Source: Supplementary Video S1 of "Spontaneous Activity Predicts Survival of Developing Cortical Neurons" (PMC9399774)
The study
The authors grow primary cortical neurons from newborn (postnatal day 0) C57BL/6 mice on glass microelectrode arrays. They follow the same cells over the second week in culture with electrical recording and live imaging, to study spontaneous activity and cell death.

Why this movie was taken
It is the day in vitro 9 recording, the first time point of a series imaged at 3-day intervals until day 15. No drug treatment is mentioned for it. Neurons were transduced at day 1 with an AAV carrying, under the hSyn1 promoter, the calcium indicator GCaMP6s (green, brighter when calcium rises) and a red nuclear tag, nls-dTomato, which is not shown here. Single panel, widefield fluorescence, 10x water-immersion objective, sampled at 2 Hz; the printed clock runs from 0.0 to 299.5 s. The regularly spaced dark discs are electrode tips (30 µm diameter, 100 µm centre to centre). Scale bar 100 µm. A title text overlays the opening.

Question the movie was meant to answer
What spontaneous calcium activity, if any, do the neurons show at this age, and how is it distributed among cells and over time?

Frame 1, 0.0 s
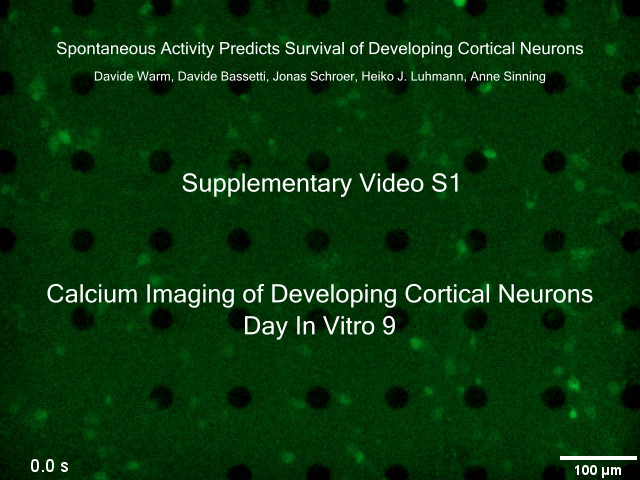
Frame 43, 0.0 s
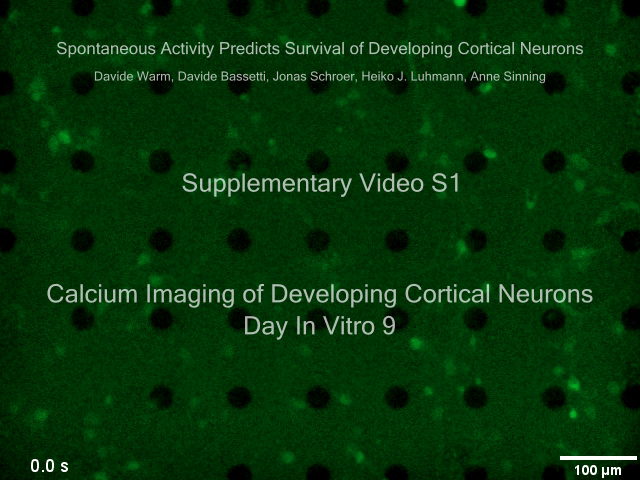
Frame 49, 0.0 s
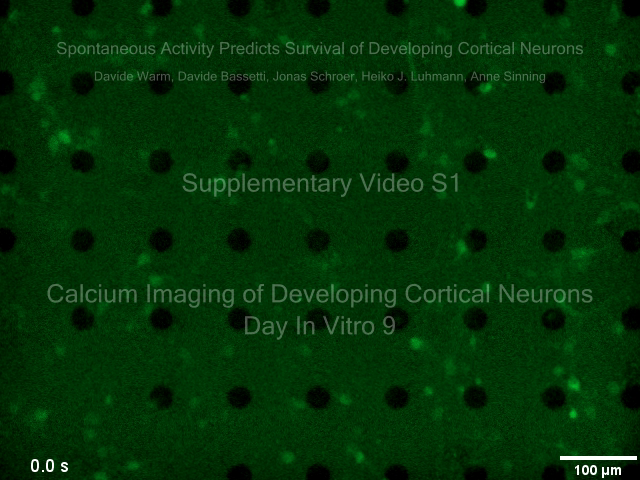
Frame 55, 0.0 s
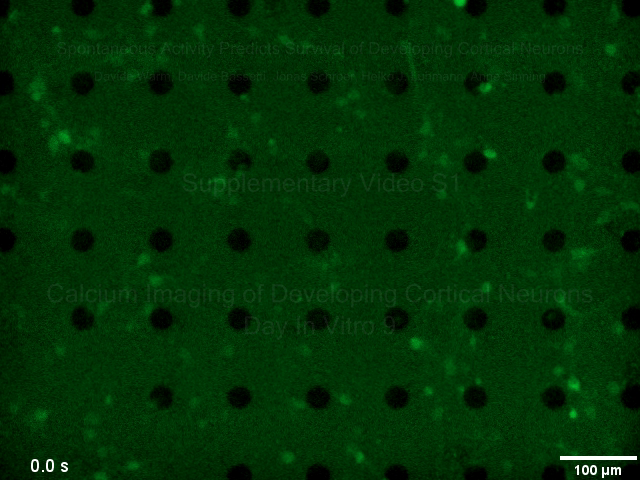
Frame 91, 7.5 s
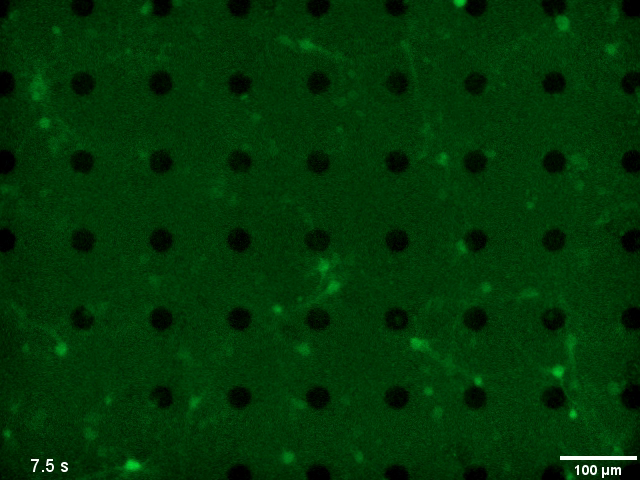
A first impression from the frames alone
Neighbours about 55 µm apart belong to opposite ensembles. Seen: the soma on one side of the electrode is lit at 0.0 s, fades by 3 s and flares with its processes at 195.5 s, but stays faint in both slow episodes. The soma on the other side flares at about 22 s and 256 s and barely changes at 195.5 s. The distance is scaled from the 100 µm electrode pitch. Inference: membership is set by wiring, cell type or intrinsic excitability, not by location. This weakens the earlier suggestion that diffusing extracellular potassium recruits cells in the slow event, because such a signal should reach both neighbours.

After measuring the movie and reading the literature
Neighbouring neurons keep different rhythms for days
In one dish of mouse cortical neurons, two cells about 60 µm apart belong to different, spatially intermixed activity groups, and 44 of 53 cells that could be followed were in the same group three days later.

The pair is as described. A and B lie 62 µm apart beside one electrode. A is bright at 0.0 s, gone by 3 s, and flares at 195.7 s; it also fires at 85 s, which the reader missed. B rises in both slow episodes and stays at baseline when A flares. Their traces are uncorrelated (-0.03).

What cannot be tested comes first. The movies carry no markers, drugs or electrode data, so cause is open. All three movies show one field (aligned within a pixel), so there is no independent culture. Six-day persistence is not established: 30 of 39 cells kept class, p=0.12, and the fast group only 3 of 6.

The reader proposed that spatial segregation would refute the idea. I split 64, 115 and 109 active somata at DIV 9, 12 and 15 into two classes. Pairs under 75 µm shared a class in 0.71, 0.55 and 0.55 of cases, against 0.60, 0.52 and 0.54 for shuffled labels; artificial patchy maps gave 0.86. Class centroids did not differ. DIV 9 does lean toward clustering: p=0.07 for close pairs, 6 of 19 close exclusive pairs opposite against 9.1 expected (p=0.12), and a centroid offset of exclusive cells (p=0.10). Strong segregation is excluded; weak clustering at DIV 9 is not.

Membership lasts a three-day step. From DIV 9 to 12, 44 of 53 cells kept class; among cells exclusive to one event kind, 35 of 37 did. From DIV 12 to 15, 65 of 83 did, but unevenly: slow 37 of 40, fast 28 of 43. The pair itself stays apart at DIV 12 (-0.23); at DIV 15 A is visible but silent.

'Opposite ensembles' overstates it: 18 of 64 cells join both event kinds, and the 85 s event ignores the division. At DIV 15 B stays active while the other group bursts.

Against a spreading potassium front, onset order repeats (rho 0.89, 41 cells) without spatial order. A uniform rise acting on cells of different threshold remains possible, so one unresponsive neighbour does not settle it. Wiring and intrinsic excitability are inferences of similar weight.

Fig 6A of the paper already draws interleaved modules at DIV 9. None of its seven figures tests distance or follows membership. Dispersed sub-populations in culture (PMC4815764) and lasting ensembles in vivo (PMC8376248) are known. What remains is the three-day persistence of intermingled groups, in one field.

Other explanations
1. Artefact (bleed-through, ring subtraction, drift, title overlay): 2%. Labels without ring subtraction agree 0.95-1.00; raw crops agree.
2. Spatial segregation with this pair an exception: 10%. For: the weak DIV 9 leaning listed above. Against: shuffle and centroid tests null at DIV 12 and 15 with working controls.
3. Diffusing extracellular potassium recruiting slow cells: about 10% as a local front. Against: A flat beside B, no spatial order of onset. Not refuted: a uniform rise acting on cells of different threshold gives the same picture. Potassium was not measured.
4. Cell type or intrinsic excitability as main cause: about 40%, untested. The repeatable onset order fits intrinsic thresholds as well as wiring. A purely GABA group is less likely, since the virus labelled 41% of Gad67+ cells against 82% of neurons.
5. Mutual inhibition between groups: 15%. For: at DIV 12 slow cells fall from 0.34 to 0.12 during the 257-260 s burst, 24 of 45 falling and 11 rising. Against: 18 of 64 dual cells at DIV 9, and at DIV 15 B stays at 150 while the other group bursts at 49.7 s.
Rivals 4 and 5 can coexist with the best reading.

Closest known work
Nearest: PMC9399774 (source, opened), Fig 6A: intermixed modules at DIV 9. Left as new: a distance test with controls, and following membership to DIV 12 (44 of 53) and from 12 to 15 (65 of 83).
PMC4815764 (opened, passages): dissociated rat cortical cultures, co-active sub-populations, some localised and some dispersed. Differs: electrodes, about 3 weeks, sequence within bursts; no following of cells over days in the passages read.
PMC8376248 (opened, passages): ensembles in mouse visual cortex last weeks, about 68% of neurons kept. Same: persistence. Differs: in vivo.
PMC9768383 (opened, passages): GCaMP6s cultures; flat controls burst as a whole with weak modularity, patterned ones give compact modules. Differs: flat dish here, intermingled groups.
PMC8326976 (opened, passages): more interneurons, fewer cells per burst. PMC4294161 (opened, passages): GABA and glutamate neurons not separable by spike features. Others seen as search openings only.

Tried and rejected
First localisation of A fell on the electrode rim; corrected. Fig 6A match failed its scrambled control. Strict antagonism rejected (18 of 64 dual cells; co-activity at DIV 15). Six-day persistence not supported (p=0.12; p=0.32 by Fisher test). My first report gave C as 16 µm from B; measured, it is 20 µm. A slow-class rhythm of 3.8 s at DIV 12 has a weak autocorrelation (0.35, sampled every 0.75 s), so I dropped it from the claim. The nearest match at DIV 15 to A in the class tables is another cell (364,429) and was not used for the pair.

